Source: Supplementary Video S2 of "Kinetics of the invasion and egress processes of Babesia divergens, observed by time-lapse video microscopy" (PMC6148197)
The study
The authors film live Babesia divergens, a single-celled parasite that multiplies inside red blood cells (erythrocytes), in asynchronous cultures of human A+ erythrocytes (strain Bd Rouen 1986), to follow how parasites enter and leave the cells. The free, extracellular form is called a merozoite.

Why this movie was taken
It is one of the recordings of parasites and erythrocytes in suspension, with no drug or genetic treatment. MitoTracker Green labels parasite mitochondria (green); PKH26 labels the lipids of the erythrocyte plasma membrane (red). Four panels show the same field: green top left, red top right, bright field bottom left, overlay bottom right (layout judged from the frames). Confocal microscope, 63x oil objective, 37 °C, 5% CO2. One frame per second; the printed clock runs from 0 to 195 s. No scale bar is visible in the frames shown.

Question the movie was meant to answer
How do the parasites and the erythrocytes behave over time, and do the position of the parasites or the shape, membrane label and bright-field appearance of the erythrocytes change?

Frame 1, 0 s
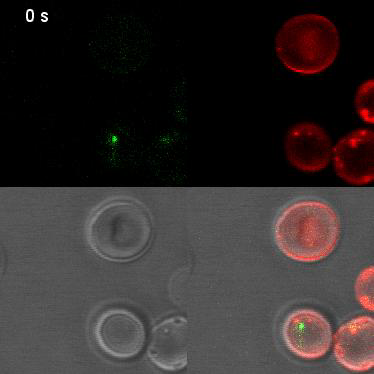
Babesia divergens lives by parasitising erythrocytes: a free merozoite attaches, pushes in within a minute or so, and then feeds and divides in the cytoplasm, typically giving pairs or tetrads. The daughters later leave, usually destroying the host, and must find new cells. Mature human erythrocytes have no mitochondria, so a concentrated MitoTracker spot marks a parasite, while PKH26 traces the host membrane that it must cross on entry and exit. The recording tests whether parasites move and whether that membrane and the cell body stay intact.

At the start, the lower erythrocyte probably carries at least one parasite, because a compact MitoTracker focus lies within its outline, with a fainter streak beside it that could be a second parasite or an out-of-focus part of the first. A single plane cannot exclude a parasite lying on the surface. This host is still closed and rounded, with a continuous PKH26 rim and a few membrane-dye puncta. The touching neighbour has a diffuse MitoTracker patch and brighter PKH26 clusters, so it may also be infected. The upper erythrocyte looks uninfected: it keeps a broad disc with a central dimple and only faint, even background. No free merozoite is evident, and neither entry nor exit is under way.

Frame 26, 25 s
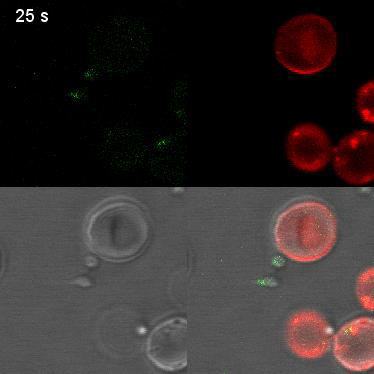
The lower erythrocyte has just undergone egress: three merozoites burst out within about two seconds and the host lysed. The cell was still closed and opaque at 6 s; at 7 s one MitoTracker-labelled merozoite sat at its edge, and by 9 s three were outside. A fourth reached the rim at 12 s, but from 13 s a refractile parasite lies within the outline again and runs from side to side there. A tetrad therefore probably released three and kept one, and the single focus seen earlier underestimated the load.

The host's bright-field contrast starts to fall at 8 s, just after the first exit, and is mostly gone by 12 s, probably because haemoglobin poured out through a breach. Its PKH26 outline stays round and no wider, while the rim brightens by about 40% by 15 s, perhaps because less haemoglobin absorbs its light. Lysis thus leaves a membrane ghost rather than fragments. In other work, *B. divergens* permeabilises the erythrocyte, probably with secreted lytic factors, and escapes a membrane that stays intact (PMC12872469).

The free merozoites change between rounded and tapered forms, suggesting active motility. One has left the field, and one now touches the upper erythrocyte, which remains intact and uninvaded.

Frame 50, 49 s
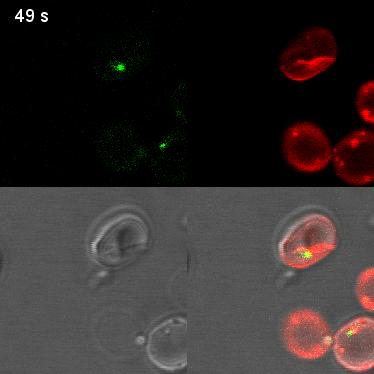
A merozoite has pushed into the margin of the upper erythrocyte, and the cell buckles within a second, probably the opening phase of invasion. Two parasites lingered at its edge through 47 s without deforming it. At 48 s a bright MitoTracker focus sits at the margin, its faint end in a small PKH26-lined dent; by 49 s the focus lies inside the outline, beside a deep PKH26 fold. In *B. bovis*, merozoites that only attach also furrow the host membrane (PMC3323635), so deformation alone is not entry. The cell keeps its bright-field contrast, so it has not lysed.

Whether that parasite is inside or pressed into the surface cannot be resolved in one plane. Its identity is also uncertain: at 47 s a refractile body touched the cell while the labelled one stood off, and at 49 s a refractile body with a fainter patch remains outside.

The fourth parasite still runs about within the ghost, covering roughly a quarter of its diameter per second on average, and now sits at the rim beside the neighbour with faint MitoTracker signal. It has not clearly passed that rim since 13 s, so it is motile and probably confined. The neighbour's MitoTracker focus stays put, consistent with an established intracellular parasite.

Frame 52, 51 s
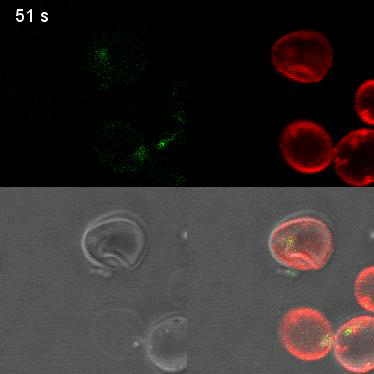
The upper erythrocyte keeps deforming, second by second, as a merozoite presses on it or works its way in. The PKH26 fold runs obliquely across the cell at 50 s, with the MitoTracker focus lying along it. By 51 s the fold has become a shallower, inward-curving lip and the outline is rounder. Such quick reshaping fits an elastic membrane skeleton being pulled and partly springing back, but tumbling of a folded disc could contribute. Bright-field contrast persists, so haemoglobin is retained.

The focus leaves the fold between 50 and 51 s, shifting about a third of a cell width and becoming dimmer and more diffuse. The ghost and the other cells change appearance at the same moment, so the focal plane is probably shifting too. The parasite may be moving or leaving the plane, and entry remains unproven.

A body outside the cell now shows faint MitoTracker signal, supporting a second merozoite still at the surface. The parasite retained in the ghost also gains signal at the rim beside the neighbour; the ghost stays closed in outline.

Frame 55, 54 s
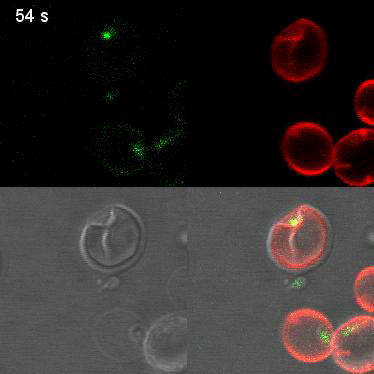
The upper erythrocyte is now folding inward around the merozoite, probably because strong adhesion at the contact site pulls the flexible membrane into a pocket. A PKH26-labelled fold crosses the cell at 52 s; by 53 s it opens at the margin as a deep notch, with the MitoTracker focus just inside it. At 54 s the notch is shallower and membrane spans its mouth, while the focus is compact and brighter where the folds meet. The parasite therefore probably stayed with the fold throughout. Because the notch faces outward, the merozoite may still lie in an external pocket, so entry is not shown. The host retains its contrast and has not lysed.

The second labelled merozoite touches the opposite margin until 53 s, then separates by 54 s. This confirms that it is distinct from the parasite in the fold, and that contact can be reversible. The ghost keeps its retained parasite at the rim beside the neighbour. Its outline looks wider than at 49 s, but other cells change appearance together, so the focal plane has probably moved to a wider section rather than the ghost swelling.

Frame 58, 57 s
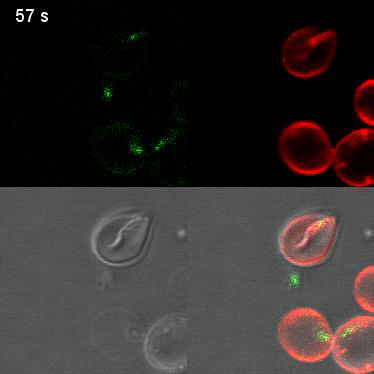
The merozoite stays with the upper erythrocyte's membrane fold through every change of shape, so it is either still bound at the surface or newly inside and wrapped by the fold. The host's margin flattens at 55 s with a PKH26-rich fold beneath it, re-notches at 56 s, and by 57 s the cell is a teardrop with a crease running from its pointed end into the disc. The MitoTracker focus follows this fold, which suggests that the parasite anchors it, although the whole cell may also be turning.

At 57 s the focus is dimmer and stretched along the crease near the tip. The parasite may have elongated or tilted partly out of the plane, so this does not show entry. The host keeps its bright-field contrast, so its membrane still holds haemoglobin despite the strain.

The second merozoite stays near the opposite margin, changing shape; its MitoTracker signal nearly vanishes at 55 s and returns by 57 s, probably because its mitochondrion leaves and re-enters the plane. The parasite retained in the ghost pauses at the rim beside the neighbour.

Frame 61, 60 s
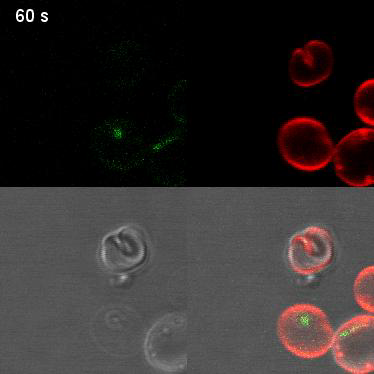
The upper erythrocyte now folds up more tightly, probably because the membrane strain from the merozoite is curling the disc into a cup. The teardrop persists at 58 s and flattens at 59 s; by 60 s the cell is compact and notched, with a PKH26-rich fold running inward. Its smaller profile could reflect folding, tilting or some water loss, but its strong contrast argues against lysis. The MitoTracker focus fades at 58 s and is gone from the fold by 59 s, so the parasite may have gone deeper, turned out of the plane or detached. Entry remains unproven.

The second merozoite regains contact with the opposite margin, appearing slender at 58–59 s and compact and refractile at 60 s; its MitoTracker signal has largely left the plane.

The ghost's parasite sets off again, travelling about a third of the ghost's diameter between 59 and 60 s, and now lies well inside its outline. It is probably gliding within the emptied host, though movement over the outer surface cannot be excluded in one plane.

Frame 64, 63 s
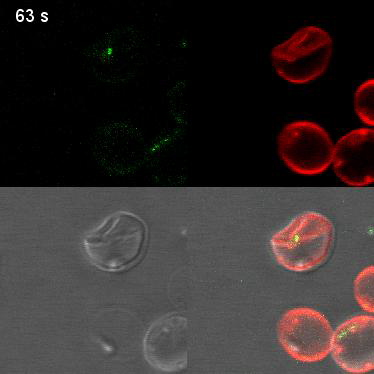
The merozoite has probably stayed lodged in the upper erythrocyte's fold while that membrane partly springs open. The cell stays tightly notched at 61 s. At 62 s it rounds up, with a thin PKH26 fold running from its margin toward the centre and a faint MitoTracker focus returning at the fold's inner end. By 63 s the cell is broader and creased, with the focus bright where folds converge. Its loss at 59 s was therefore probably defocus, and the earlier shrinkage mostly folding or tilting. The parasite could be internal or in a deep external pocket, and the host has not lysed.

The second merozoite is no longer seen outside by 63 s; a refractile spot just within the margin may be it, overlapping the host. A round body farther off, probably the one that has hovered in the medium near this cell since about 26 s, now shows MitoTracker signal, so it is probably another free merozoite.

The ghost's parasite sweeps along its rim, covering roughly a quarter to a third of its diameter each second and elongating. This directed path suggests gliding, perhaps guided by the membrane, on either its inner or outer face.

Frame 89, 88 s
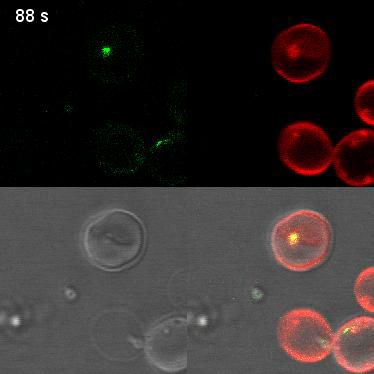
The upper erythrocyte has very probably been invaded, and its membrane is now recovering. The fold keeps re-forming across the cell until 84 s with the MitoTracker focus on it, then opens within about two seconds. At 76 s PKH26 forms a small ring around the focus at the fold's inner end; by 88 s the host is round, and a compact PKH26 spot stays with the parasite inside its outline. The merozoite probably dragged host membrane in around itself as a parasitophorous vacuole: in *B. bovis*, a PKH26 ring around the merozoite marks successful invasion, and the vacuole breaks down within ten minutes (PMC3323635). A surface pocket seen face-on is not excluded. The host keeps its contrast, so it apparently stayed sealed, and it rounds up roughly 40 s after first buckling.

A merozoite, probably the second one, appears just outside this host at 70–71 s, touches it again at 77–78 s and then moves away, so these contacts did not lead to entry.

The ghost's parasite keeps circling within the ghost's outline, reaching the side touching the neighbour by 88 s. This long confinement favours trapping, although its roaming alone cannot prove it.

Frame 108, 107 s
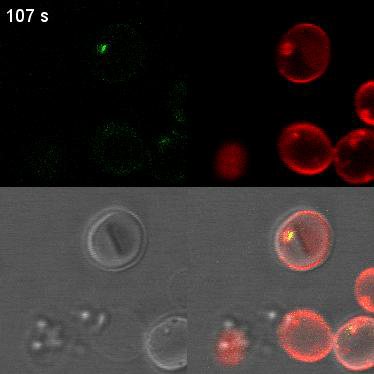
The upper erythrocyte seems to have survived invasion and settled, with the new parasite enclosed near its margin. The MitoTracker focus and its PKH26 spot shift together from well inside the disc toward the edge, mostly by 98 s, then stay there. The spot looks partly ring-like at 98–104 s, fitting a parasite still wrapped in host-derived membrane, though host turning could cause the shift and a face-on pocket is not excluded. Bright-field contrast persists, but a straight groove now crosses the cell beside the parasite, so shape recovery is incomplete; it may be a tilted dimple or residual fold.

The ghost's parasite keeps roaming, going from the neighbour's side across the ghost, back by 101 s, and to the opposite rim by 107 s, still without a clear escape. A free merozoite has approached that rim from outside.

A cluster of refractile bodies with diffuse, fluctuating PKH26 signal has drifted nearby. It is probably several parasites with host membrane, lying out of the focal plane.

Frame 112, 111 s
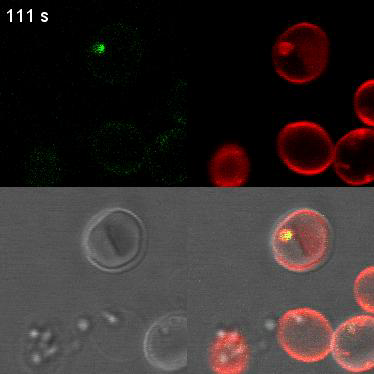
The refractile cluster now looks like a second lysed erythrocyte, with several parasites in or on its membrane ghost. Its PKH26 signal was a diffuse patch through 109 s, broadened at 110 s, and by 111 s is an oval rim around a dimmer centre, while bright field shows almost no cell body, as expected after haemoglobin loss. The first ghost changes at the same moment, losing its membrane puncta and looking wider, so the focal plane has probably shifted and this is not fresh lysis. The parasites change arrangement within the second outline, suggesting that some remain behind after host rupture, though passive tumbling could contribute.

The first ghost's parasite moves inward from the rim and tilts, still without escaping. The body outside shows faint MitoTracker signal at 110 s, supporting a free merozoite, and rounds up without entering.

The upper erythrocyte keeps its contrast and groove. At 111 s its PKH26 spot resolves as a small ring beside and partly around the MitoTracker focus, which fits a parasite still held in host-derived membrane.

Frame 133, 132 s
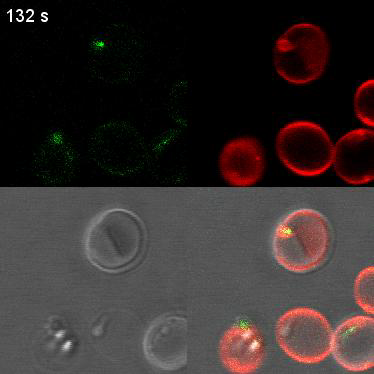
The free merozoite moves from one ghost to the other without finding a host it can enter. At 114 s it lies at the first ghost's rim, with the roaming parasite just inside, and neither crosses. Its MitoTracker focus then travels away, reaching the second ghost's edge by 128–132 s, partly because that ghost drifts closer. It probably sticks to ghost membrane that still carries receptors, but attachment and chance contact look alike here.

The first ghost's parasite runs along the lower rim at 118–125 s, crosses most of the ghost by 128 s and ends tapered at the opposite rim. Although it keeps moving, it stays within the same outline, further favouring trapping. The second ghost still holds its clustered parasites.

The upper erythrocyte keeps its contrast and groove, but its MitoTracker focus and PKH26 spot edge closer to the margin, where the outline is slightly notched. A pocket still joined to the surface therefore remains possible.

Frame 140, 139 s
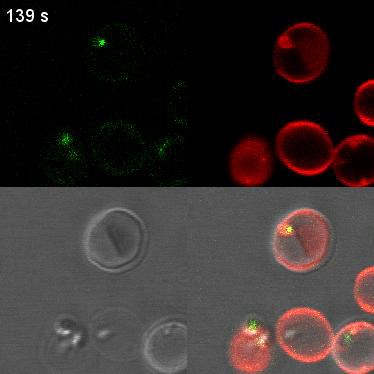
The free merozoite now seems tethered to the second ghost: its MitoTracker focus keeps its place at the ghost's edge while the ghost drifts about a fifth of its diameter toward the first. Travelling together favours adhesion over chance contact, though the focus could instead belong to one of that ghost's own parasites. The refractile cluster keeps rearranging, and fainter MitoTracker signal appears within it, so more than one parasite probably remains there.

The first ghost's parasite rounds up at 133–136 s, tapers at 137 s and is compact again by 139 s, covering little distance. It is probably flexing or tilting rather than gliding, and it still does not exit.

The upper erythrocyte is stable. Its parasite sits at the inner end of a PKH26-rich patch reaching the margin, so a membrane connection to the surface remains possible.

The infected neighbour shifts and its MitoTracker streak shortens, while PKH26-rich projections become clearer inside its rim. Cell turning probably explains this; retained bright-field contrast argues against lysis.

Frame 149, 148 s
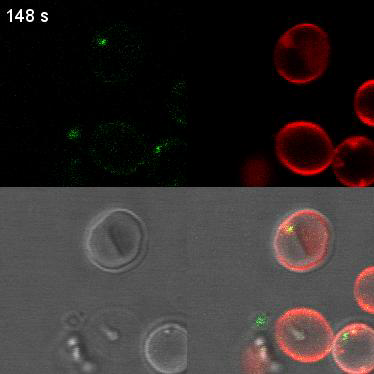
The merozoite at the second ghost separates from it, so the tether inferred at 139 s was weak or only chance contact. Its MitoTracker focus stays at the ghost's edge until about 144 s. By 146 s a small round body accompanies the focus, and by 148 s a clear gap separates it from the ghost. The ghost's PKH26 profile shrinks and fades, probably because the ghost is sinking out of the plane rather than dissolving. Its parasites spread into a chain and move with it. The free body could instead be one of them that escaped.

The first ghost's parasite turns and elongates at 142–146 s, then lies near the centre, still not exiting.

In the upper erythrocyte, the PKH26 patch gradually dims and its link to the margin blurs. The MitoTracker focus barely moves but loses more than a third of its signal over the same seconds, while the cell's PKH26 rim stays steady. Parasite and membrane dimming together suggests that both are tilting out of the plane, not that membrane is dispersing from around the parasite or that the dyes are bleaching. The host remains unlysed.

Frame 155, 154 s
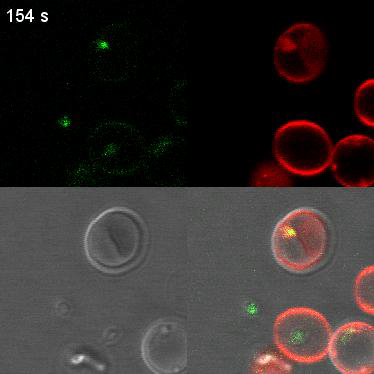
The new parasite in the upper erythrocyte still appears wrapped in host-derived membrane. The PKH26 patch, dim at 148 s, and the MitoTracker focus strengthen together from about 152 s, and by 154 s a compact PKH26 spot coincides with the focus, as expected if both had tilted out of the plane and returned. The link to the margin is less distinct, but other cells change appearance at 153–154 s, so a shift of focal plane could hide a narrow neck and closure remains unproven. The host keeps its contrast and groove.

The free merozoite moves away from both ghosts by about a quarter of a ghost diameter, staying rounded, so drift is as plausible as motility. The second ghost's PKH26 fades until about 152 s, then returns as a broad patch beside the first ghost, confirming that it had left the plane rather than dissolved. Its parasite chain turns with it, probably passively.

The first ghost's parasite barely travels; its MitoTracker signal appears at 150 s and its elongated body becomes rounded, consistent with tilting in place. It still does not exit.

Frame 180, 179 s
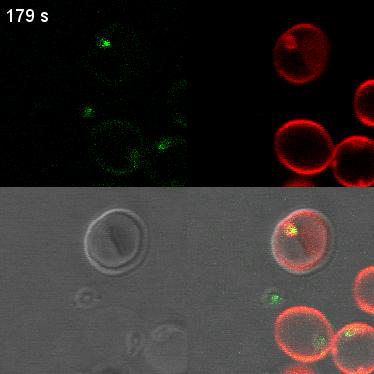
The infected neighbour has now lysed, with no parasite seen leaving. Its bright-field contrast holds until 162 s, is about half lost by 166 s and levels off near 176 s, as expected when haemoglobin escapes, while its PKH26 outline stays round. The upper erythrocyte keeps its contrast, so a focus change is unlikely. As the cell clears, an oval parasite carrying the MitoTracker signal becomes visible inside its margin. The loss takes about 14 s, against about 5 s at the first burst, perhaps through a smaller breach. Permeabilisation without exit is possible: in other work, *B. divergens* whose motility machinery was blocked with cytochalasin D still permeabilised the host (PMC12872469). Part of the cell lies outside the field, so an exit there cannot be excluded.

The first ghost's parasite reaches the side touching the neighbour by 166 s, as that cell lyses, but both PKH26 rims persist between them and the timing may be coincidence. It remains within the ghost.

The free merozoite wanders back and forth, leaving and re-entering the plane, and ends near the first ghost without binding a host. In the upper erythrocyte, the parasite and its PKH26 spot stay together near the slightly notched margin, so vacuole closure remains unresolved.

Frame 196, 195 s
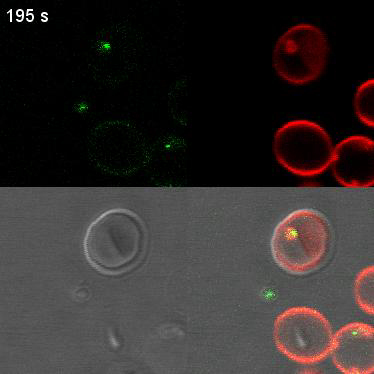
The first ghost's parasite is still motile but has not escaped about three minutes after the host burst. It sweeps along the inside of the PKH26 outline from the neighbour's side, over the top and to the far side by 190 s, then crosses into the middle, where it turns slender and refractile and its MitoTracker signal drops out, probably because it tilted or left the plane. Following the rim without crossing it fits gliding inside a trapping membrane, though movement over the outer surface is not excluded.

The free merozoite approaches the upper erythrocyte until 190 s, then retreats across a visible gap, so it never engages this already occupied host. Drift could explain this too.

The lysed neighbour changes little more: its bright-field contrast was already near its floor, its PKH26 outline persists, and its oval parasite with the MitoTracker focus stays inside, so egress has not followed.

By 195 s the new parasite's PKH26 spot is rounder and more separate from the upper erythrocyte's margin, favouring internalisation, though a narrow neck could remain. This host survives to the movie's end unlysed, still grooved.

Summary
*Babesia divergens* must leave a spent erythrocyte and quickly find another, and this movie catches much of that cycle. Between 7 and 9 s, three merozoites burst from the lower erythrocyte; a fourth reached the rim at 12 s but was within the outline again at 13 s. The host lost most of its bright-field contrast by 12 s, leaving a round PKH26-labelled ghost. At 48 s a merozoite dented the margin of the upper erythrocyte, which buckled at 49 s, and the parasite then stayed with its membrane fold through repeated reshaping (54 s). At 76 s PKH26 ringed the parasite, and by 88 s it lay within the rounded cell with a PKH26 spot, so it very probably entered, taking host membrane with it. This host stayed unlysed to 195 s, though still grooved. Meanwhile the fourth parasite roamed within the first ghost's outline, probably trapped. A second ghost carrying parasites came into the plane around 111 s. The neighbour lost its contrast between 162 and about 176 s while its parasite stayed inside. A free merozoite contacted or approached other cells and ghosts without entering any.

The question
The movie answers clearly that all of these features can change. Parasites shift position from second to second. The upper erythrocyte goes from a disc (0 s) to a deeply folded cell (54 s) and back to a nearly round one (88 s), gaining a local PKH26 spot that persists at 139 and 195 s. The lower erythrocyte and the neighbour lose bright-field contrast, yet both keep a PKH26 outline (54 and 195 s), so lysis removes contents without fragmenting the membrane. The movie only partly answers whether parasites truly cross membranes: one confocal plane cannot separate an internal vacuole from a surface pocket, or gliding from all passive drift.

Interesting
First, a parasite remains within a ghost's outline for about three minutes (13–195 s) while moving freely, although its three siblings left within about two seconds. The breach may have closed, or been too small to find again. I am moderately confident of trapping; fast z-stacks with an extracellular dye that reports open holes would test it.

Second, the neighbour lost its contrast over about 14 s without visible egress, whereas at the first burst contrast fell within about 5 s, just after the first exit. Permeabilisation may sometimes occur without prompt exit, or this host may have failed independently. I am confident of the lysis but not its cause; longer recordings with a haemoglobin-leakage readout and protease or motility inhibitors could separate these.

Third, the lower cell's PKH26 rim brightened by about 40% during lysis (7–15 s) without widening: its outline stayed within about 5% of its starting diameter through 46 s. Loss of haemoglobin absorption could explain this, but so could a change in the cell's height or in dye binding. The outline looks wider later (54 and 195 s), but the main steps, at 49–53, 110–113 and 153–155 s, coincide with changes in other cells, so focal shifts are likelier than swelling. I am confident of the brightening, not its cause; z-stacks and hypotonic ghosts would test it.

